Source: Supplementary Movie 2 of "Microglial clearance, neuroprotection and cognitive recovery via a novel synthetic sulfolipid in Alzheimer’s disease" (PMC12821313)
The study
The authors test how a synthetic sulfolipid, Sulfavant A (SULF A), a ligand of the receptor TREM2, affects mouse microglia, in culture and in a mouse model of Alzheimer's disease.

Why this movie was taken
It is one of two untreated control movies, to be compared with two movies of co-cultures given 10 µg/mL SULF A. Primary cortical neurons from wild-type newborn mice were co-cultured with purified primary mouse microglia (1 neuron to 2 microglia, on day 11 in vitro). No SULF A here. Single panel, greyscale transmitted light (it looks like phase contrast), no fluorescent marker; nothing in the frames labels which cells are neurons and which are microglia. Live imaging on a Zeiss Observer Z1, one image every 20 min for 24 h (about 71 frames). No clock or scale bar is seen in the frames.

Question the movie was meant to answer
Without treatment, how do the cells in the co-culture move and change shape, and what do their processes do, over a day?

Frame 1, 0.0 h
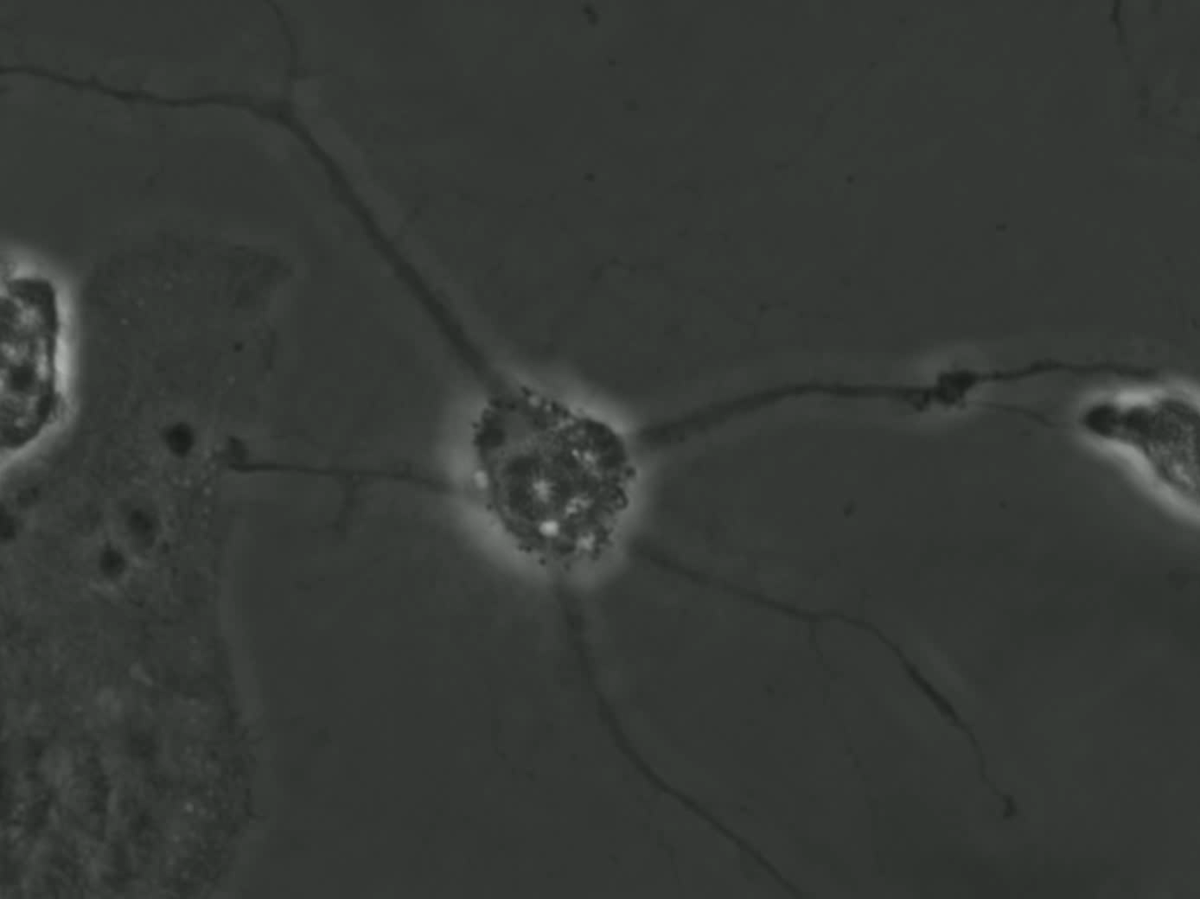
Cortical neurons and microglia share this culture, and their contacts can change over hours. Neurons extend processes on microtubule cores, with actin-rich tips that explore and retract. Microglia crawl, survey their surroundings and engulf debris. In other work, their lipid-sensing receptor TREM2 signals through DAP12 and SYK to support survival, motility and phagocytosis. SULF A is meant to engage TREM2; with none added here, the movie sets the baseline for cell movement and process remodelling.

The central cell is probably a neuron: its compact, refractile body sends out five long processes, some tapering and branching, one ending in a small dark tip that could be a growth cone. A ramified microglial cell is not excluded, since nothing is labelled. Its body is packed with granules and bright vesicle-like inclusions, and its rim is knobbly, which may mean stress, ageing in culture or attached debris. Its processes are nonetheless continuous, so it is not overtly fragmenting.

One process reaches the edge of a very thin, spread cell, perhaps an astrocyte left from the cortical preparation; its dark spots could be nucleoli or inclusions. The compact, refractile cells at either side are candidate microglia. A single frame cannot tell stable contacts from transient ones; movement will help.

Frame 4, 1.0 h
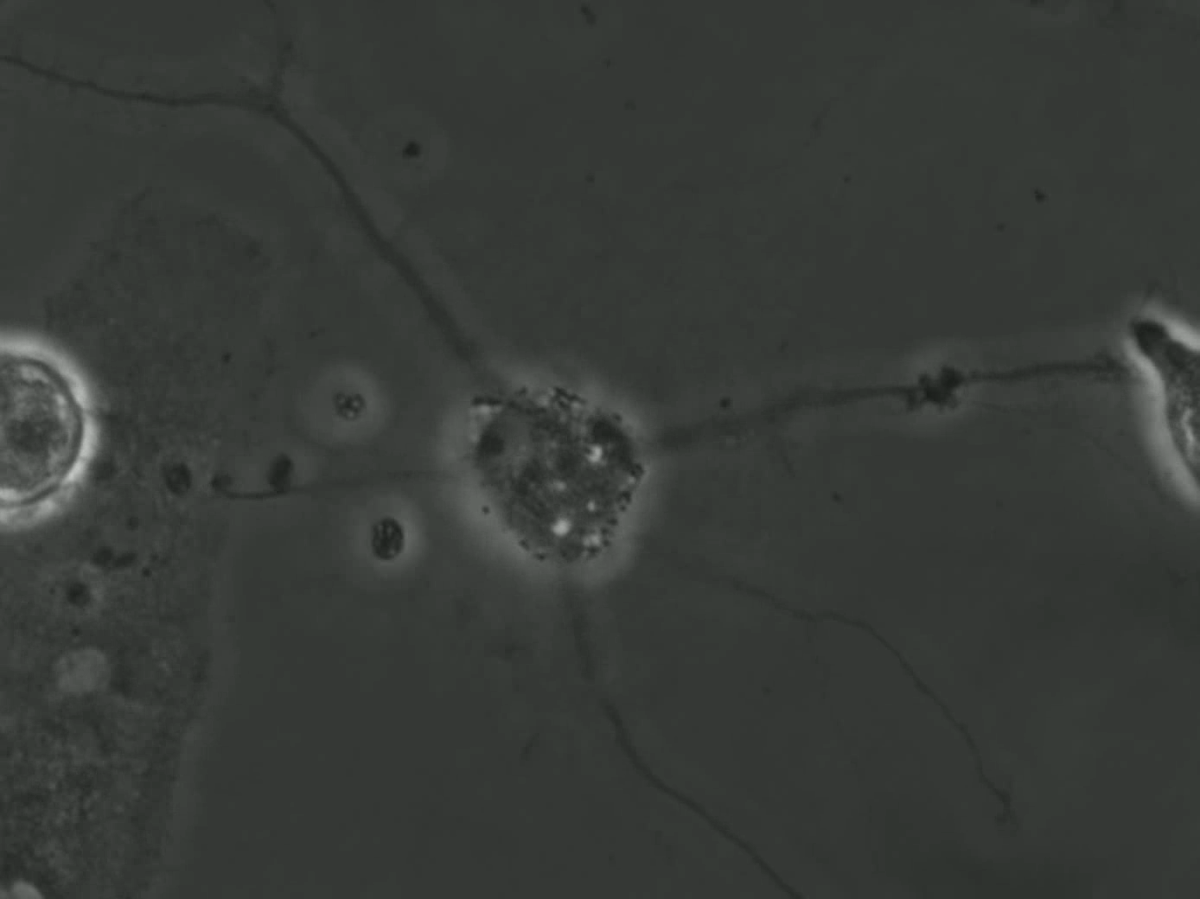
Cells of different kinds behave differently over this first hour. The central cell keeps its body and main processes in place but prunes its fine extensions: a side twig on the process reaching the spread cell is gone by 0.3 h, and a swelling on the lower branching process evens out. That swelling may have been cargo or membrane moving along the shaft. Such stable trunks with labile twigs fit a neuron, with microtubules supporting the trunks and actin turning over in the twigs, though slight defocus may exaggerate the loss.

The tapered neighbouring cell swings its tip toward the neuron-like process, away and back again, probably microglia-like probing. The opposite candidate rounds up by 0.7 h and shifts, perhaps through loosened adhesion or early mitosis. The spread cell withdraws its lower margin and gains a pale, vacuole-like body. Its dark spots move independently, so they are more likely inclusions than nucleoli. Granular bodies, probably cell debris, arrive between the cells; no engulfment is visible.

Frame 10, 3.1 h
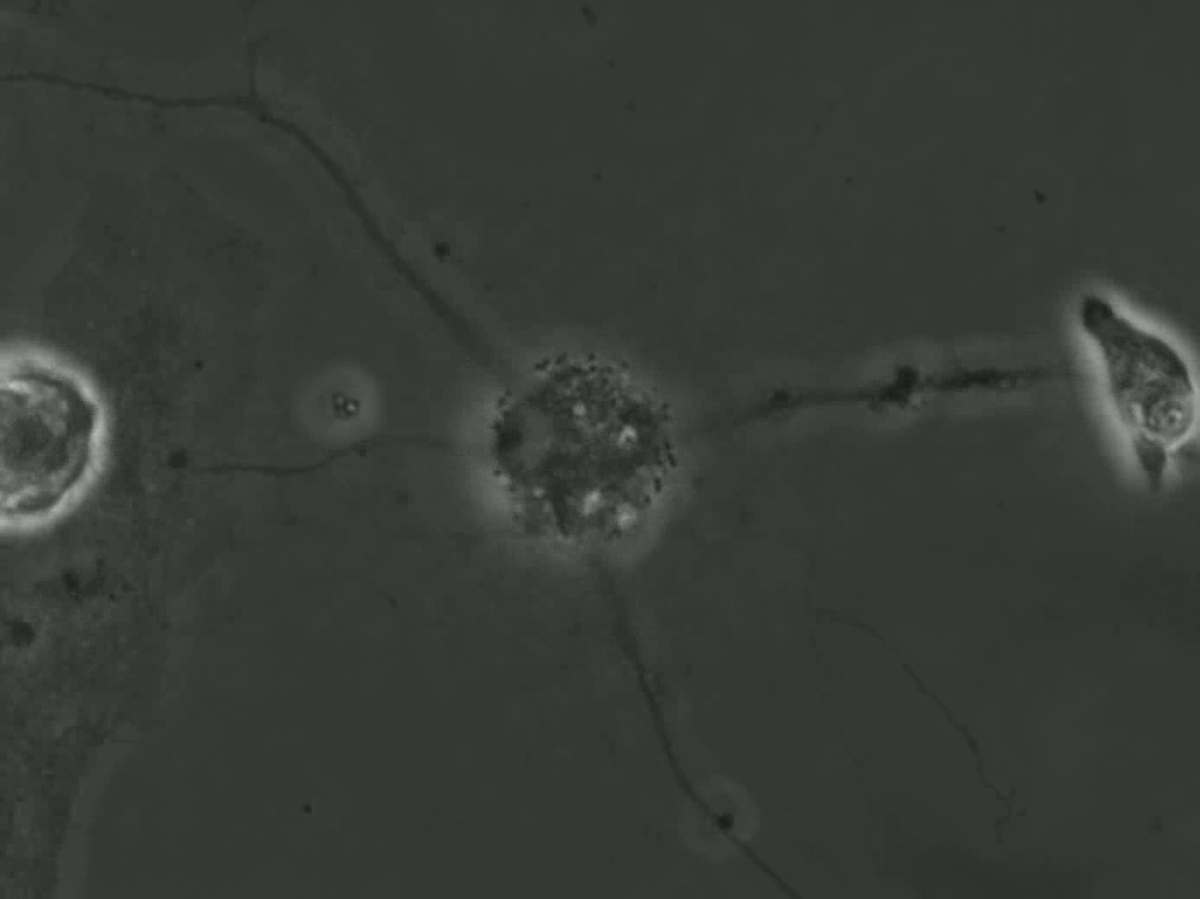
The central cell now redistributes its arbor. Its body rounds up and shifts about a sixth of its width toward the tapered cell. A dark knot on the process between them creeps inward, and the process's far part thickens and darkens from about 2.1 h, leaving a faint strand near the tapered cell. This suggests retraction, with membrane and cytoplasm bunching along a shaft that persists, though debris sticking to it is possible. The tapered cell advances after 2.4 h; whether it follows the process or is pulled by it is unclear.

On the opposite side, the process tip moves outward as the spread cell's lower margin recedes, so it may be growing or dragged along. The fine branching process loses its visible link to the body, perhaps by thinning or lifting from focus.

Free particles settle on the arbor: one floats beside the lower process at 1.4 h and sits on its shaft as a bead by 1.7 h. Granular bodies reach the central cell by 1.4 h; one lies against its rim at 2.1–2.7 h and is gone by 3.1 h. Uptake is possible, which would favour microglia, but drift is not excluded. The rounded cell has not divided, weakening the mitosis idea.

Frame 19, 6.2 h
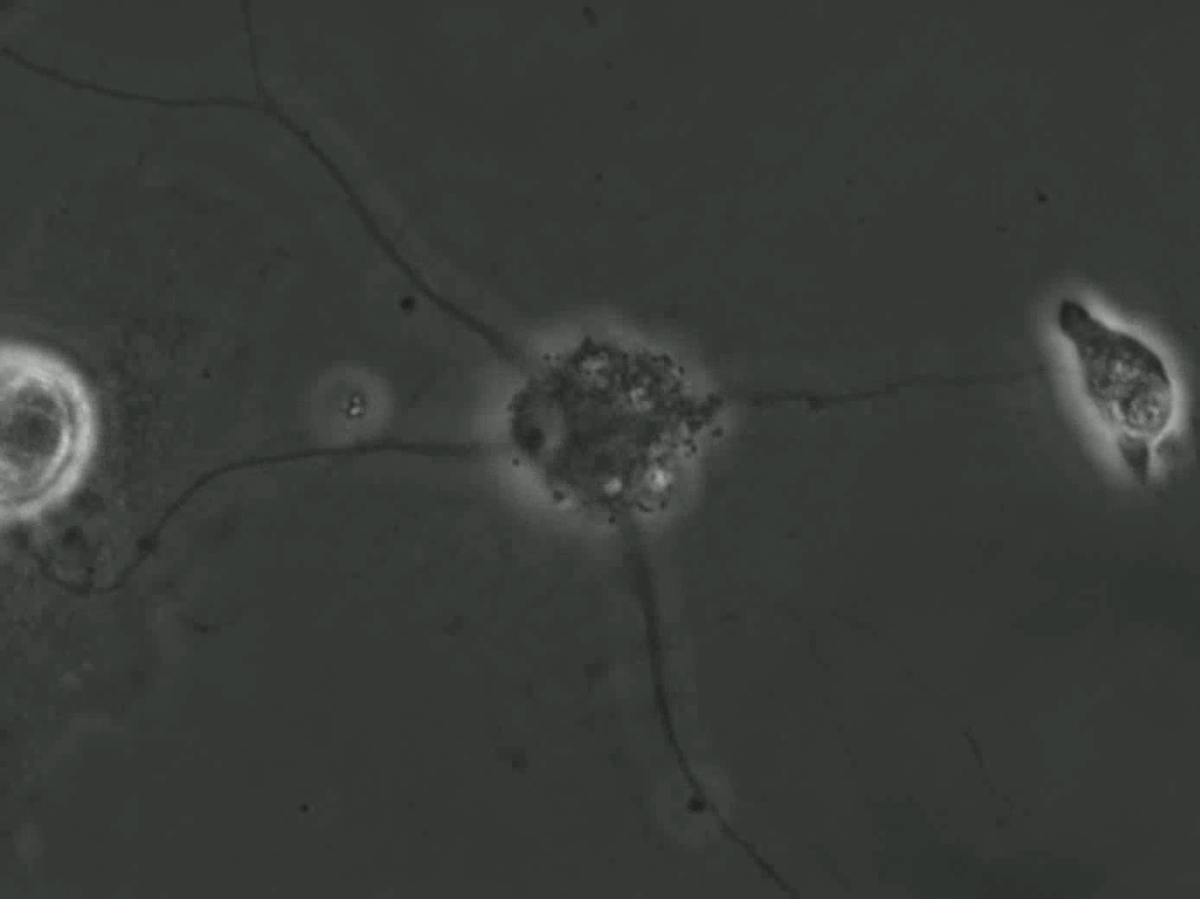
The central cell now grows in one direction while gathering material in from the other. Its process on the spread cell's side thickens and lengthens: after 3.4 h the tip curves around the spread cell's edge, and by 6.2 h it has looped to just beneath the rounded cell. The continued advance and turning favour true outgrowth over dragging, probably actin-led steering at the tip with microtubules filling in behind. This suits a neurite, perhaps guided by the spread cell's surface; contact with the rounded cell is not established.

On the opposite side, the body itself moves another quarter of its width toward the tapered cell until about 4.4 h, then eases back. The dark swelling comes to meet it: it quickens after 3.4 h, covers about three-quarters of a body width in less than two hours, reaches the rim by 5.1 h and blends into it by 6.2 h. The thin strand left behind still runs to the tapered cell, so the process is emptied rather than withdrawn. That pace is far below typical motor-driven cargo, so bulk cytoplasm, a collapsing side structure or attached debris is likelier, perhaps drawn in by the same contraction that shifts the body.

The fine branching process has nearly vanished, suggesting loss, detachment or defocus. The tapered cell edges inward but keeps its shape.

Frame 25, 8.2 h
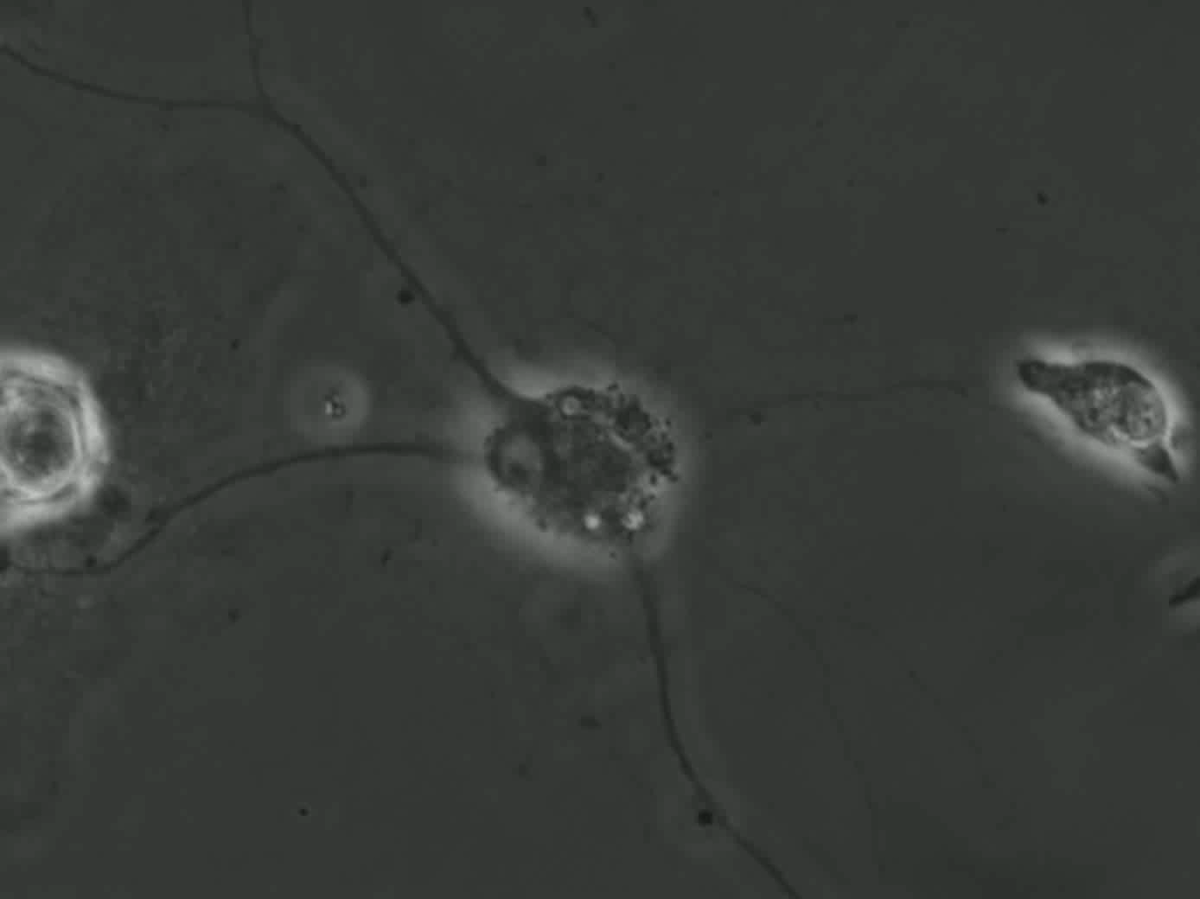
The central cell is shifting its body toward the spread cell, about a fifth of a body width, as its processes on that side take the load. Its branching trunk there straightens and thickens at the base, while the curled end of the outgrowing process flattens by 7.2 h and runs out of view beneath the rounded cell. Straightening rather than slackening suggests anchored, tensed processes, probably actomyosin pulling against adhesions. In migrating neurons elsewhere, tension along an extended leading process helps pull the body after it (PMC7490296). A pale oval with one dark spot, probably the nucleus and its nucleolus, already lies at the leading side, as it has since about 2.4 h, while rim granules gather at the rear. The trailing strand to the tapered cell thins and by 8.2 h has no clear link to the body.

The tapered cell swings its narrow end toward the strand by 6.5 h, then mostly holds: quick reorientation, little travel. The rounded cell's rim wrinkles without dividing. A dark, rod-shaped body enters behind the tapered cell at 8.2 h; it could be debris or part of another cell.

Fine strands reappear below the central cell, so my inference that the branching process was lost was probably too strong; thinning or focus may have hidden it.

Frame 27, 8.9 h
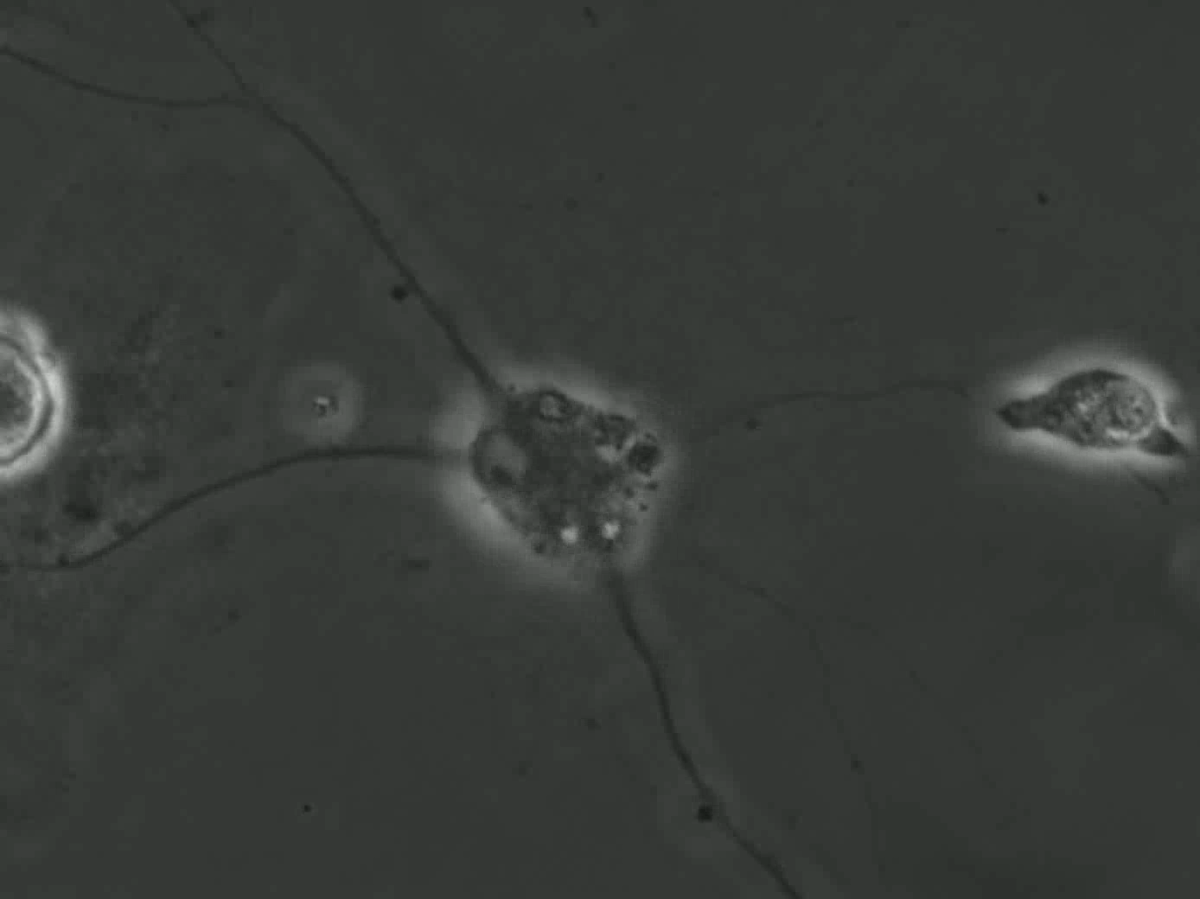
The central cell keeps shifting toward the spread cell, by about a tenth of a body width, while its far arbor stays anchored: the lower process's base moves with the body, but the bead on its shaft hardly moves. One outer branch of the trunk swings into line with it while its sister branch holds, consistent with tension from a newly shifted attachment, perhaps a moving tip beyond view. Rear granules gather into larger dark clumps, possibly by vesicle fusion.

The rounded cell moves quickly, sliding partly out of view by 8.6 h. The outgrowing process beneath stays put, which argues against firm attachment between them. That process straightens as its bead moves outward alongside the spread cell's dark inclusions, so the spread cell may be pulling it; dragging deserves more weight than I gave it.

The tapered cell, mostly by 8.6 h, rotates its narrow end toward the strand. The strand now reaches nearly to the central body, so a thin link may persist.

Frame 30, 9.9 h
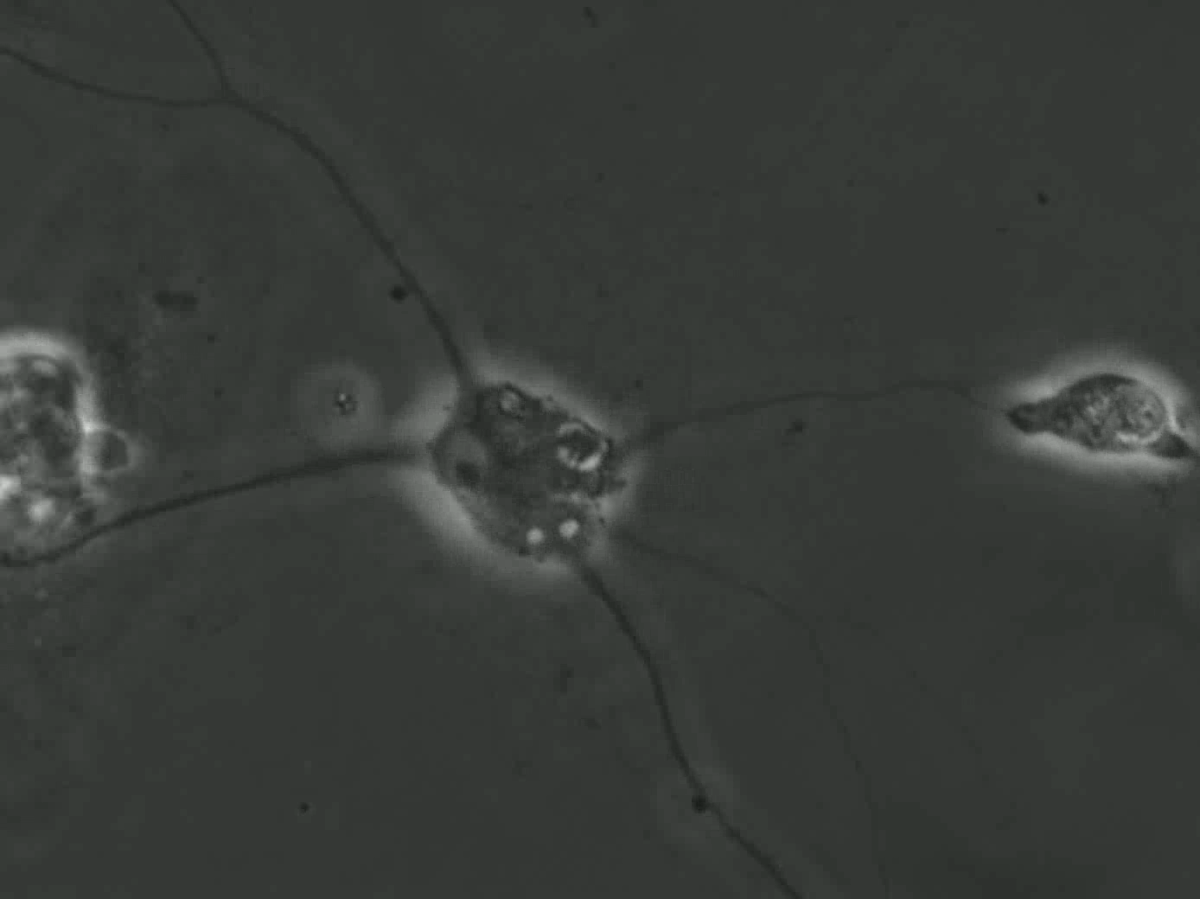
The rounded cell abruptly changes state: it slides back into view as a smooth sphere until 9.6 h, then by 9.9 h has an elongated, lumpy outline with bright inclusions and a pale bulge. The bulge is probably a pressure-driven bleb or early lamellipodium as the cell respreads, though injury or early death is possible. Its lower end now borders the outgrowing process; contact is unproven, and part of the cell is hidden.

The central cell moves about another fifth of a body width toward the spread cell. The process there straightens and darkens while its bead travels outward, again fitting pull or active outgrowth. The trunk's fork shifts the same way and its previously aligned branch now bows, so tension there has probably eased. A rear granule clump becomes bright-rimmed, perhaps a swelling vacuole.

The strand toward the tapered cell and the fine branching process now visibly reach the body, correcting my suggestion that these links were lost. The tapered cell barely moves.

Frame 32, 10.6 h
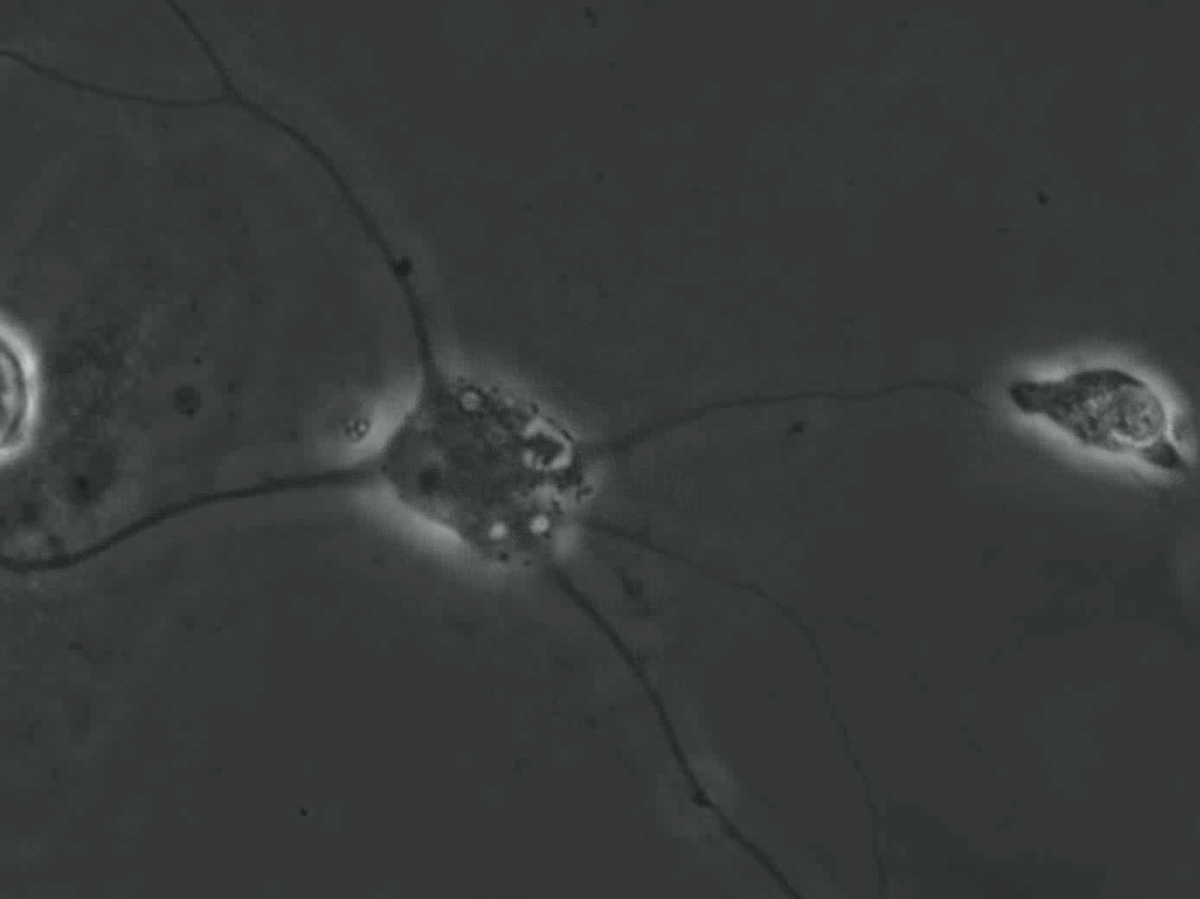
The central cell keeps advancing toward the spread cell, by about a fifth of a body width, and its body flattens. Its leading side draws into a wedge between the two main processes and its halo weakens, probably as actomyosin pulls against firm leading adhesions. The process base on the lower side follows while its bead stays put. A small dark fragment appears behind the body, perhaps shed membrane or debris.

The outgrowing process bends more instead of straightening, so the body now seems to gain on an anchored shaft; external pulling is less convincing here. The trunk swings onto a neighbouring dark bead, which moves outward with it by 10.6 h, suggesting adhered debris.

The rounded cell loses its bulge and becomes smooth by 10.3 h, then withdraws further, so my respreading reading was premature and the lumpy phase was transient. The process stays behind, again arguing against firm attachment. A dark body that came in over the spread cell's edge keeps crossing it, in shorter steps each time, as settling debris would; it is probably not one of the cell's own inclusions. The tapered cell only tilts.

